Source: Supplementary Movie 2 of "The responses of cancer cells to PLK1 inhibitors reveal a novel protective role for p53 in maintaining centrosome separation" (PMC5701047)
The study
The authors treat human cancer cell lines with or without the tumour suppressor p53 with PLK1 inhibitors such as GSK461364, and compare survival, cell cycle and passage through mitosis.

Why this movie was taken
It is one of four matching movies (p53+/+ or p53-/-, with or without 20 nM GSK461364). This one shows HCT116 human colon carcinoma cells with the TP53 gene deleted (p53-/-), listed as untreated; the legend gives DMSO, the drug solvent, as the control. Live cells are stained with SiR-DNA, a far-red DNA dye (Cy5 channel), shown in grey: brighter means more dye signal from DNA. Single panel, no labels, clock or scale bar. Deltavision Elite, 40x objective, 4 optical sections 5 µm apart; how they were combined is not stated. Images were taken every 4 min for 250 time points; this file has 224 frames, so the exact time span is unsure. Pixel size is not stated.

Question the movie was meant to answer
Without drug, how do p53-/- cells go through mitosis, how long does it take, and how does it end?

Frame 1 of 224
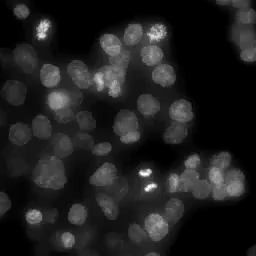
These HCT116 colon carcinoma cells grow as crowded epithelial islands and lack p53, so they cannot use its p21-dependent arrest to stop damaged or abnormally divided cells. Their mitotic machinery should otherwise work: PLK1, not deliberately inhibited here, is known to mature centrosomes, help build a bipolar spindle, stabilise kinetochore-microtubule attachments and trigger cytokinesis. The spindle checkpoint holds anaphase until chromosomes are attached. The movie therefore sets the drug-free baseline for how long mitosis lasts and whether it ends in two daughters. SiR-DNA reports only chromatin, so spindle and membrane behaviour must be inferred.

The population is cycling asynchronously. Most cells are in interphase, with smooth, rounded, decondensed nuclei. Near the upper edges of the islands, two cells have compacted their chromosomes into bright, ragged masses, one broad as in prometaphase or a plate seen face-on, the other narrower and probably nearing metaphase. Lower down, one cell has already separated its chromatids into two compact, roughly parallel sets, placing it in late anaphase or telophase, so at least this cell has satisfied the checkpoint. Two moderately condensed masses in the upper cluster could be sister sets or neighbouring mitotic cells. Nuclear size varies, and one very large nucleus may be polyploid, though overlapping nuclei could mimic this.

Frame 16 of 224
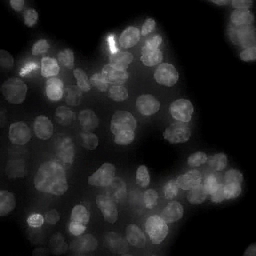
Mitosis runs quickly and in a bipolar way here: three cells pass from condensed chromosomes to two separated sets within this interval, nominally about an hour. The two compacted cells at the island's upper edges each align a plate and then split it. A third, just below, is granular and condensing at frame 3, has a plate by frame 6 and separated sets by frame 9, roughly 24 min at 4 min per frame. Such prompt anaphase suggests that kinetochores attach efficiently and the checkpoint is satisfied, freeing APC/C to trigger cohesin cleavage. All three pairs then dim, spread and round up as chromatin decondenses, as does the earlier late-anaphase pair. Cytokinesis is likely but not visible with a DNA dye.

Two more cells have entered mitosis and now hold metaphase plates, one tight, the other less compact. The two masses in the upper cluster decondensed together, favouring telophase sisters. Absence of p53 does not visibly hinder division so far.

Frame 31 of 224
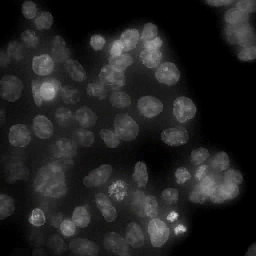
Four more cells segregate their chromosomes into two sets, so drug-free p53-/- mitosis remains brief and bipolar. The two earlier metaphase cells split their plates at frame 18; by frame 21 their sister sets have moved well apart and are already dimming and rounding. CDK1 inactivation at anaphase probably drives this decondensation, while spindle elongation and then cell respreading carry the daughters apart.

In the right-hand cluster, a cell has granular, condensing chromatin at frame 17, a plate by frames 20-22 and two sets at frame 23, nominally about 24 min. Below it, another is granular at frame 23, aligned as a short bar by frame 26 and separated by frame 30, about 28 min. Its mass broadens at frames 27-29, just before it splits, so it is probably a plate that turned face-on. A neighbour now enters mitosis, its chromatin granular from about frame 29 and in discrete clumps by frame 31, typical of late prophase or prometaphase.

The small, bright-rimmed lower-left nucleus never progresses through division, so it is probably not mitotic; early chromatin damage or death is possible.

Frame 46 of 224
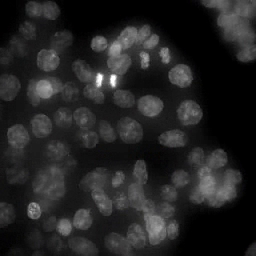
Three more cells complete chromosome segregation, each into two sets, so fast bipolar mitosis is still the rule without p53 or drug. The clumped prometaphase cell in the lower island forms a plate by frame 33, holds it through frame 36 and has split by frame 39, nominally within 32 min. Its daughters then dim and enlarge as chromatin decondenses.

In the upper island, two cells show granular, prophase-like chromatin at frame 36. By frame 39 ragged chromosome arms project outward, implying that the nuclear envelope has broken down, and both are aligning chromosomes by frame 41. The outer cell enters anaphase at frame 43, its neighbour only between frames 43 and 46, consistent with each cell satisfying its own spindle checkpoint. Strands joining the outer cell's sets at frame 43 are gone by frame 46, so they were probably trailing arms rather than a lasting bridge.

The small lower-left nucleus is now more compact and speckled, still without dividing; this favours dying-cell chromatin but does not prove it.

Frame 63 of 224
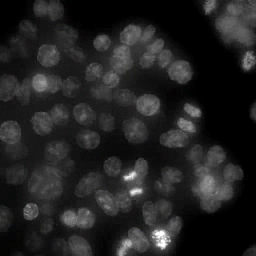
Without p53 or drug, two more cells complete bipolar segregation. At the island's right margin, one nucleus is granular at frame 49, a ragged prometaphase mass at frame 52 and a plate at frame 55. The plate tilts at frames 56-57, probably as the spindle turns within the cell, and frame 58 shows two sets separating perpendicular to it, nominally 36 min after prophase. By frame 63 these sets are dimmer and broader, the start of decondensation. A lower-island cell is faster, going from granular chromatin at frame 56 to a plate at frame 59 and separated sets at frame 62, about 24 min.

More cells enter mitosis. The large, bright lower nucleus condenses from about frame 56 and is still a broad, ragged mass at frame 63: prometaphase, or a plate seen face-on, so not evidence of arrest. A neighbour and two cells in the upper-right cluster have also condensed. The earlier upper-island daughters now have rounded interphase nuclei, so mitotic exit proceeds. The small speckled nucleus persists undivided and has not fragmented, leaving its fate unresolved.

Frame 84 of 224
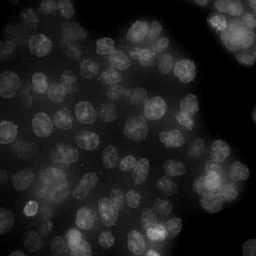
The large-nucleus cell resolves the earlier doubt: its ragged chromatin forms a tight plate by frame 65 and two sets by frame 69, so its checkpoint is satisfied without arrest. From first condensation near frame 56, that is nominally about 52 min, slower than its neighbours. Extra chromosomes might lengthen alignment, but DNA content is not measured. Its visible daughter dims yet remains a bright, broad mass at frame 84. The adjacent cell separates its chromosomes by frame 67, as do the two condensed cells of the upper-right cluster, at frames 65 and 67; each of these three takes only about 24-28 min from first condensation.

The central sister sets broaden by frame 67 and become rounded, dimmer nuclei by about frame 73-77. This shows chromatin decondensing within roughly an hour, probably as CDK1 substrates are dephosphorylated and nuclear envelopes re-form.

After frame 69 no cell in the main island is seen to condense or split. In the upper-right cluster, however, a new cell condenses from frame 78, and its chromosomes form a ring, as in a prometaphase or early metaphase figure seen from the spindle pole. By frame 84 the ring has closed into a compact ragged mass, so cycling continues there. The small speckled nucleus remains compact and undivided.

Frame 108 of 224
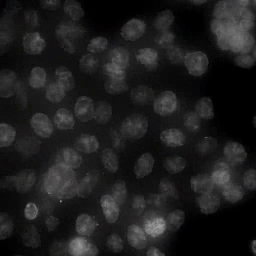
Mitotic activity pauses in the main island: over nominally about 96 min, no cell there can be followed through a clear plate or chromosome separation, whereas every earlier interval had several divisions. The last separation there was at frame 69, so the gap is already about two and a half hours. With few cells in view this may be chance, or a cohort dividing together and now passing through interphase. A G2 delay is another possibility: SiR-Hoechst damages DNA and reduces mitotic entry in RPE1 and U2OS cells [PMC5962532], and Chk1/Wee1 signalling does not need p53, but one lull cannot show this.

The pause is not absolute. The condensed upper-right cell splits into two sets at frame 85, and these move apart by frame 86 and decondense into the crowded cluster after frame 88. From first condensation at frame 78 it needed only about 28 min, so a cell that does enter mitosis still satisfies its checkpoint quickly.

The bright daughter of the large-nucleus cell rounds up by about frame 96 and remains a granular, bright nucleus, consistent with slow decondensation and re-entry into interphase. Two large nuclei near the right margin keep nearly the same area, within about 5%, and show darker, nucleolus-like regions, as expected in interphase; DNA replication is not measured. The small speckled nucleus stays compact, undivided and unfragmented.

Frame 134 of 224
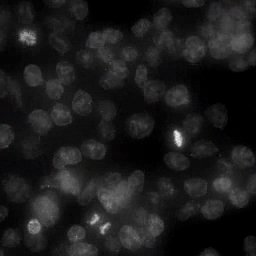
Mitosis resumes across the island, so the earlier lull was temporary and gives no sign of a lasting G2 arrest. A very large lower-left nucleus turns granular at frame 109, forms an unusually long plate at frames 114-122, and splits into two sets at frame 123, nominally about 56 min. Its plate is about a third longer than a typical plate here and carries roughly twice the dye signal, which suggests extra chromosomes; cells without p53 are known to tolerate these. If it carries extra centrosomes, they were probably clustered, since it segregates to just two poles.

Two upper cells divide in succession, splitting at frames 119 and 122, and a lower cell goes from granular chromatin at frame 126 to a plate at frame 130 and two sets at frame 133. All three take about 24-28 min, as fast as before the lull. A right-hand cell is slower: granular at frame 113 and ragged by frame 115, it becomes compact from about frame 119 but shows a clearly edge-on, tight plate only at frames 133-134, over 70 min after becoming ragged, and has not split. Late-attaching chromosomes could hold its checkpoint on, though a tilted plate may hide earlier alignment. An upper-left cell has just entered prometaphase.

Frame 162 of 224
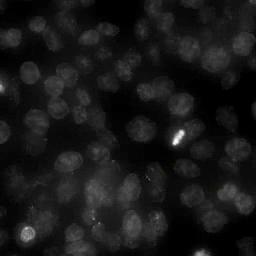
One cell is now clearly held in metaphase while its neighbours divide, so drug-free mitosis is not uniformly quick. The right-hand cell still has a compact, unsplit plate at frame 162, nominally 112 min after it first looked tight and just over 3 h after it became ragged at frame 115; this strengthens the case for a real delay. The plate repeatedly changes orientation, swinging through more than 90° between about frames 147 and 162, which suggests a spindle that turns, probably under cortical dynein pull on astral microtubules. No stray chromosome is obvious, so a few weak or hidden attachments may be keeping APC/C inhibited; dye or light stress could contribute.

Its neighbours do satisfy their checkpoints, but more slowly than most cells earlier. The upper-left cell condenses at frame 130, shows its plate edge-on at frame 139 and face-on as a ring at frames 140-141, and splits at frame 144, about 56 min. A central-left cell is condensed at frame 135, aligned by frame 140 and split only at frame 151, about 64 min, so much of its time is spent in metaphase. Most earlier cells needed 20-36 min. Both pairs of daughters then decondense, as does the lower anaphase pair. A cell at the bottom edge condenses from frame 156, so mitotic entry continues; the small speckled nucleus remains undivided.

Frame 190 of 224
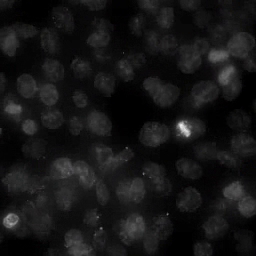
The delayed metaphase cell is now losing an ordered plate without entering a clean anaphase. Its chromosomes are still a tight bar at frame 172 and broaden at frames 174-181, perhaps partly through tilting. From frame 183 the bar is seen edge-on again, now with small pieces of chromatin lying off both of its faces, so tilting alone does not explain them. It has been in mitosis for about 5 h since becoming ragged at frame 115. Cohesion fatigue is a plausible explanation: in cells held in metaphase by other means, sustained spindle pull separates some chromatids prematurely and these re-engage the checkpoint, on average after about 2.7 h in HeLa and 6 h in RPE1 cells [PMC3149067]. The 4.5 h here lies between these. Chromosomes slipping off faulty attachments would look similar.

Its neighbours show that the mitotic machinery works generally. The large upper-right nucleus turns granular at frame 171, forms a long plate by frame 178 and has two sets at frame 182, nominally 44 min; both are dimming by frame 190. A left-hand cell condenses at frame 172, shows its chromosomes face-on as a ring at frames 179-180, and splits at frame 181, about 36 min. The bottom-edge cell separates two sets at frame 167; one decondenses into a nucleus and the other leaves the view.

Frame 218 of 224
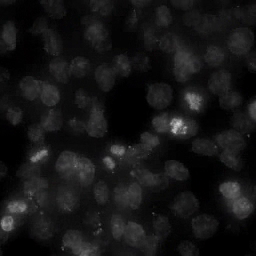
The delayed cell's plate keeps breaking up without segregating its chromosomes. Its bar is ragged from about frame 199, is again recognisable at frames 204-207 with pieces of chromatin on both sides, and is a cluster of separate clumps by frame 218, nominally almost 7 h after it first looked ragged. The chromatin stays condensed, so CDK1 is probably still active and the cell has not slipped out of mitosis. Scattering after a long-held plate fits partial cohesion fatigue better than a simple tilt, but spindle failure, faulty attachments or early death remain possible.

Right beside it, another cell condenses at frame 193, forms a tight plate by frame 198 and splits at frame 205, about 48 min; its daughters then decondense. This argues for a cell-specific fault rather than a general block. A central cell also goes from condensation at frame 203 to two sets at frame 215, about 48 min. Two other cells are slow. A left-hand cell condenses at frame 198 and has held a turning plate since about frame 200. A lower-left cell has been condensing since about frame 191; it shows an edge-on plate at frames 204-208, a broad, probably face-on one at frames 209-215 and a bar at frames 216-218, still unsplit after about 108 min. A cell above the delayed one has been in mitosis since about frame 210.

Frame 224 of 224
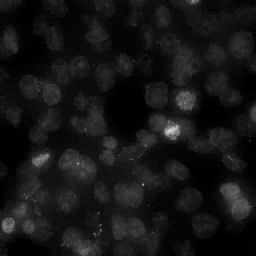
The delayed cell is still in mitosis when the movie ends, nominally over 7 h after it first looked ragged, but its spindle still seems able to move chromosomes. Its scattered clumps partly regather into a bar by frames 220-221, and by frame 224 chromatin lies off both sides of that bar, so the plate is unstable rather than gone, with tilting probably adding to the changes. This fits partial cohesion fatigue or faulty attachments, and its fate is unknown.

The lower-left cell resolves the earlier doubt: its bar splits between frames 218 and 219, its sets move apart by frame 220, and both dim by 224. From first condensation it took about 112 min, the longest completed mitosis followed here. The central daughters also round up and decondense. The left-hand cell keeps its plate, now more than 100 min after it condensed. The cell above the delayed one, bar-like until about frame 218, becomes a round, granular disc, probably chromosomes turned face-on, about 56 min after it entered mitosis. Overall, without drug, nearly all p53-/- cells that could be followed divide in two within about an hour, but the late entrants are slower than the early ones, and prolonged mitoses cluster near the end.

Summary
These p53-null HCT116 cells cycle asynchronously, and most divide quickly. SiR-DNA shows chromatin condensing, aligning into a plate, splitting into two sets and decondensing into interphase nuclei. This order implies a bipolar spindle, a satisfied checkpoint and APC/C-triggered cohesin cleavage, none of which is imaged directly. At a nominal 4 min per frame (224 frames, about 15 h), 27 cells could be timed from first condensation to two sets. The 15 that entered before frame 80 took a median of 28 min (20-52); the 12 that entered from frame 109 on took a median of 46 min (24-112). In the main island no chromosome separation was followed between frames 69 and 119 and no cell was seen to condense from about frame 70 to frame 109, although a cell in the upper-right cluster split at frame 85. A very large nucleus turned granular at frame 109 and segregated to two poles at frame 123. One cell behaved differently: ragged at frame 115, it had a tight plate from about frame 133 to frame 172, then chromatin scattered off an unstable plate, and was still condensed at frame 224, nominally over 7 h later. Another cell was still at metaphase over 100 min after condensing.

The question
The movie answers this largely. Without drug, p53-/- cells mostly complete a bipolar mitosis in about 20-60 min and leave two decondensing chromosome sets. Clear examples are frames 3-8, 29-38, 37-43, 109-123 and 171-182. A few are delayed, most strikingly at frames 115-224 (plate at 162, disordered at 218), and that cell's ending is unknown. Cytokinesis is inferred, because membranes are unlabelled. Crowding, overlap and cells leaving view prevent a full count, and timings are good to about one or two frames. This movie alone cannot show what p53 loss or GSK461364 changes. For comparison, in the matching drug-treated p53-/- movie, cells with condensed, ring-like or scattered chromosomes accumulate over time, so the few late delays here are far from that state.

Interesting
First, the delayed cell held its plate and then lost order, with pieces of chromatin on both faces of the bar about 4.5 h after it became ragged. Scattering after long metaphase arrest is documented in HeLa and RPE1 cells, on average about 2.7 and 6 h into mitosis, and strengthening cohesion delays it [PMC3149067]. Cohesion fatigue is therefore plausible, as are faulty attachments; it would explain the scattering but not the first delay. My confidence is high for a real delay, low for its cause. Imaging labelled kinetochores and spindle, and testing whether Wapl depletion prevents scattering, would separate these.

Second, a giant nucleus, present from frame 1, divided into two sets. Its plate was about a third longer than typical, with roughly twice the dye signal, so extra chromosomes are likely, with any extra centrosomes clustered. I am sure of the two-way split but less sure of the ploidy. Centrin and centromere markers would test this, and following the daughters would show whether they keep cycling without p53.

Third, mitosis slowed late in the recording. The first cells after the lull were mostly still fast, but those entering after about frame 130 took 36-112 min. Accumulating light or dye stress, crowding or nutrient loss could do this. Dye damage alone fits imperfectly: SiR-Hoechst reduces mitotic entry in RPE1 and U2OS cells [PMC5962532] and causes anaphase bridges in several lines [PMC10509460], but in both studies mitosis itself was not lengthened. The lull could reflect such reduced entry or chance; the untreated p53+/+ movie shows several divisions in the same frames, so it is not a timed event shared by both. Confidence is moderate for the slowing, low for its cause. Varying dye and light doses, with H2B-fluorescent cells as a dye-free control and γH2AX staining, would test it.

